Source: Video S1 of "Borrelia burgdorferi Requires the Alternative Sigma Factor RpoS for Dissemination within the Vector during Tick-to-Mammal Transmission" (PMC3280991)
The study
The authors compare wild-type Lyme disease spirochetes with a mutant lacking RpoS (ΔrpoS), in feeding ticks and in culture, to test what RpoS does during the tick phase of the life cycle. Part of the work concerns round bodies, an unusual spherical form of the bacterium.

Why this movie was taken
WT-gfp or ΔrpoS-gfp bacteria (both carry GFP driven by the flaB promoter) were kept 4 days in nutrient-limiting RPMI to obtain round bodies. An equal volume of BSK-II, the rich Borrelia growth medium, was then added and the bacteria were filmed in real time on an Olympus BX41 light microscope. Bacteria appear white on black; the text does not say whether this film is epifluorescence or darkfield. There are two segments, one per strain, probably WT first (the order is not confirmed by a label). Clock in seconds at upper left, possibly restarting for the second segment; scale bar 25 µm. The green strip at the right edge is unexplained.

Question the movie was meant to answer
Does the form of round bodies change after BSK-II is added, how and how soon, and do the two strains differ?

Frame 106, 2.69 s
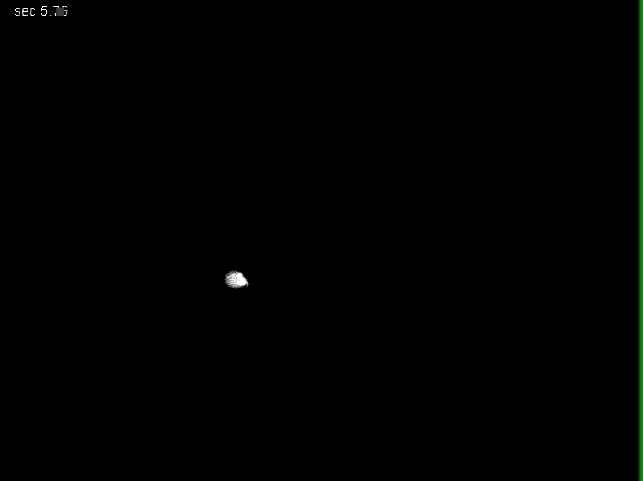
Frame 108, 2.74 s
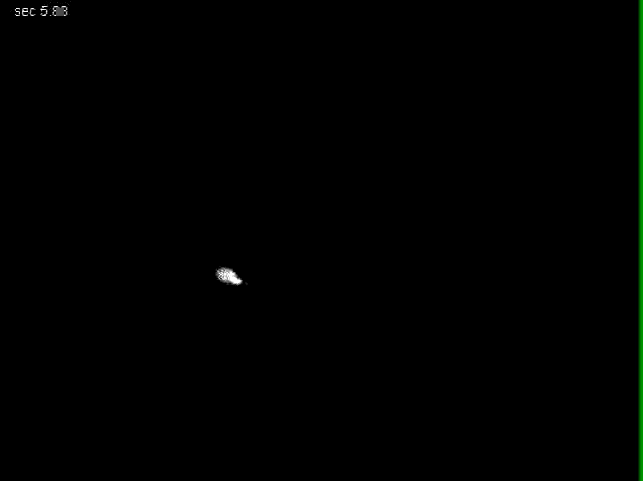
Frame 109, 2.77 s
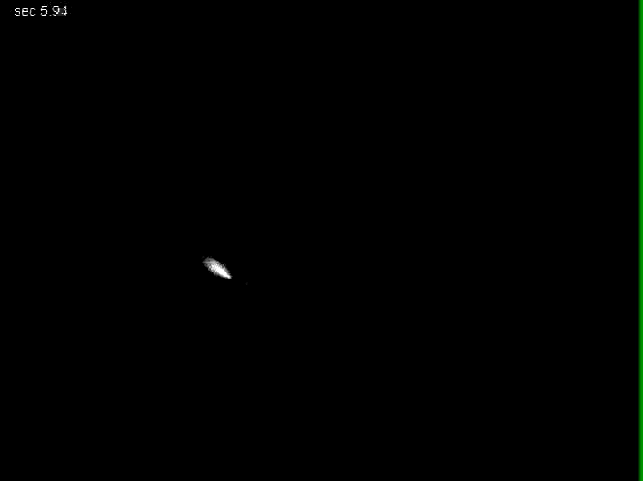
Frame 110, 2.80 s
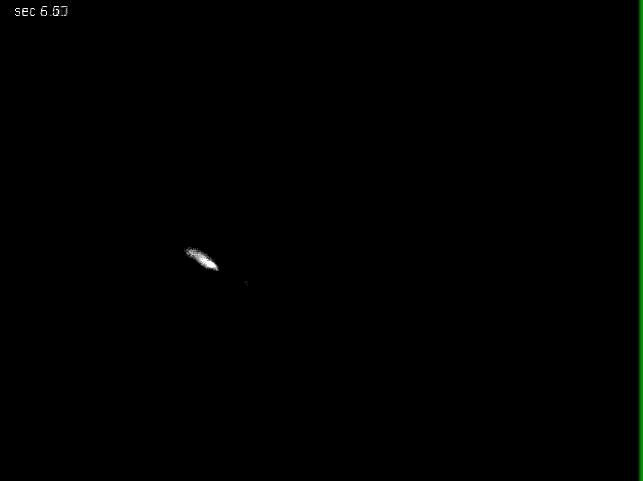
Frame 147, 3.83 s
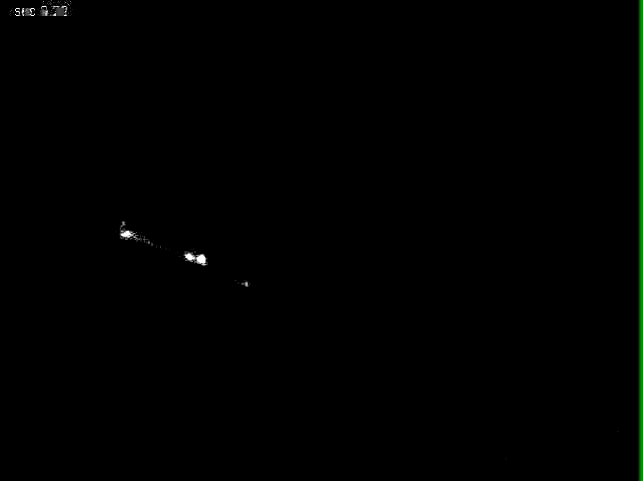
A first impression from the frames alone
Wild-type round body waits about 4 s after BSK-II, then opens as one abrupt mechanical event. Seen: the sphere keeps its outline past the stated addition time (about 1.5 s on the movie's clock), starts deforming at about 5.7 s, and is a long thread by about 6.4 s. Its leading end reaches roughly 100 µm per second, then stops. Established: normal Borrelia swimming is only a few micrometres per second, and new protein synthesis takes far longer than this. Inference: long latency followed by a fast, self-terminating release looks like crossing a threshold (membrane tension, osmotic change, failure of an adhesion, or pull by flow). It does not look like gradual regrowth, so calling it recovery may mix physical unfolding with physiological recovery.

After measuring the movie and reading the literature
One starved Lyme bacterium opens late, then fast
In one filmed wild-type cell, a ball-shaped Lyme bacterium kept its shape for about four seconds after rich medium was added, then unrolled in about 0.7 seconds into a roughly 47 µm thread while one end stayed in place; the speed rules out growth, but whether fluid pulled it or the cell released itself is untested.

The cause of this opening cannot be tested here: no tracers, flow-matched medium, killed cells or inhibitors were filmed, and the full event is seen in one wild-type cell.

Starved Lyme spirochetes fold into round bodies, a long cylinder coiled inside a loose outer membrane. The question is what happens when rich medium returns.

The first reader's description holds for 1 of 1 wild-type cell. The title card gives addition at about 1.5 s; a jolt at 0.96-1.14 s suggests that liquid disturbed the field slightly earlier. The cell keeps its area until 5.7 s, although from about 5.2 s the body creeps upward by roughly 0.4 µm, so the start is not wholly abrupt. The far end then moves from 7 to 46 µm between 5.70 and 6.42 s, with one step at 115 µm/s, and stops. The change of shape over many frames is not a focus effect.

Two features were missed. A dim spot remains where the sphere's bright bump had been, so one end stays in place. And the run is unsteady: it slows as a paired lump halts about 16 µm from that spot, then continues. For four seconds afterwards the length is constant, without swimming.

The mutant segment gives mixed evidence. One of three cells becomes a thread after over 5 s, one elongates partly, one is not seen to open. Two cells about 87 µm apart begin to move at the same frame and open within a few frames, which favours a shared outside event. But they move in opposite vertical directions; the streak crossing the field moved none of three cells; and no cell became a thread when displaced at addition. In the mutant thread the bright lump stays while the thin part extends, the reverse of the wild-type picture. Pull by liquid is therefore only slightly ahead of release from within, where the medium matters, as the RPMI control in tick midguts suggests. The wait may be mixing time.

'Fast, not regrowth' is supported; 'crossing a threshold' is one of several open readings. The main point is already in the source paper: elongation within 3 s, without extensive repair. Its Methods do not say how medium was delivered. Left as new are the wait, longer than 3 s on the authors' clock, and the end that stays in place. Other papers opened describe days or minutes. The useful caution is narrow: in this cell, elongation shows unfolding, and restored motility was not seen.

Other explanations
Mechanical rivals:
1. Threshold inside the cell: osmotic or membrane-tension release of a stored coil (about 35%). For: 0 of 3 mutant cells became threads in the first displacement; streak moved no cell; in the paper RPMI did not open tick-derived bodies while BSK-II did. Against: common onset in 2 of 3 mutant cells; slow pre-drift of the whole WT body. Not tested: inhibitors, osmotic controls.
2. Active swimming or flagellar uncoiling (about 15%). For: a few mutant and WT parts move in directions not explained by one stream. Against: step speeds up to 115 µm/s and no motion in the next 4 s. Not tested: uncoupler or flagella mutant.
3. Growth or synthesis (under 1%). Against: 0.72 s.
4. Focus or display artefact as the whole effect (about 3%). For: summed intensity jumps 46% at frame 106 and background is clipped. Against: outline and aspect ratio change progressively across frames 104-111.
Separate question, why the wait: late mixing of BSK-II (about 50%) against a true cell latency. The early jolt shows liquid moving, not its composition, so this cannot be decided.

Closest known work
NEAREST: PMC3280991 (opened): same film; elongation in ≤3 s, no extensive repair needed. Left as new: the wait of about 4 s in 1 WT cell, the end that stays in place, and the unsteady run.
Alban et al. 2000 (not opened; known through PMC3280991): round bodies elongate within seconds of serum addition.
PMC4339653 (opened, keyword passages): water-induced bodies revert over days, no ATP detected after 1 or 24 h in medium; different induction and readout.
PMC5387694 (opened, keyword passages): shape changes in 1-5 min under serum or water, mostly into the round form.
PMC4570706 (opened, keyword passages): RPMI round bodies and RelBbu; no opening kinetics in passages read.
PMC6521364 (opened, keyword hits were references only): review.
PMC6403890 (abstract only): grafted collapsed polymers unfolding in shear, an analogy.
PMC2542414 (abstract only): Borrelia tethering in blood flow, not round bodies.

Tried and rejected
Duplicate frames: none. Tracers beside the WT cell at opening: none found; the same search did find the frame 245 streak, so bright ones would be seen, dim ones would be clipped. Streak as proof of drag: rejected, it moved none of 3 cells. Whole-field shift as cause of the common onset: rejected, opposite directions. Third mutant cell as a synchrony test: not usable, too dim. Mutant shrinkage before opening (largest cell 445 to about 204 px): not used, refocusing at frames 228-237 and fading. Waving after opening: not seen. Thread gap as breakage: cannot be told from defocus or clipping. Literature: nine searches found no single-cell opening kinetics.

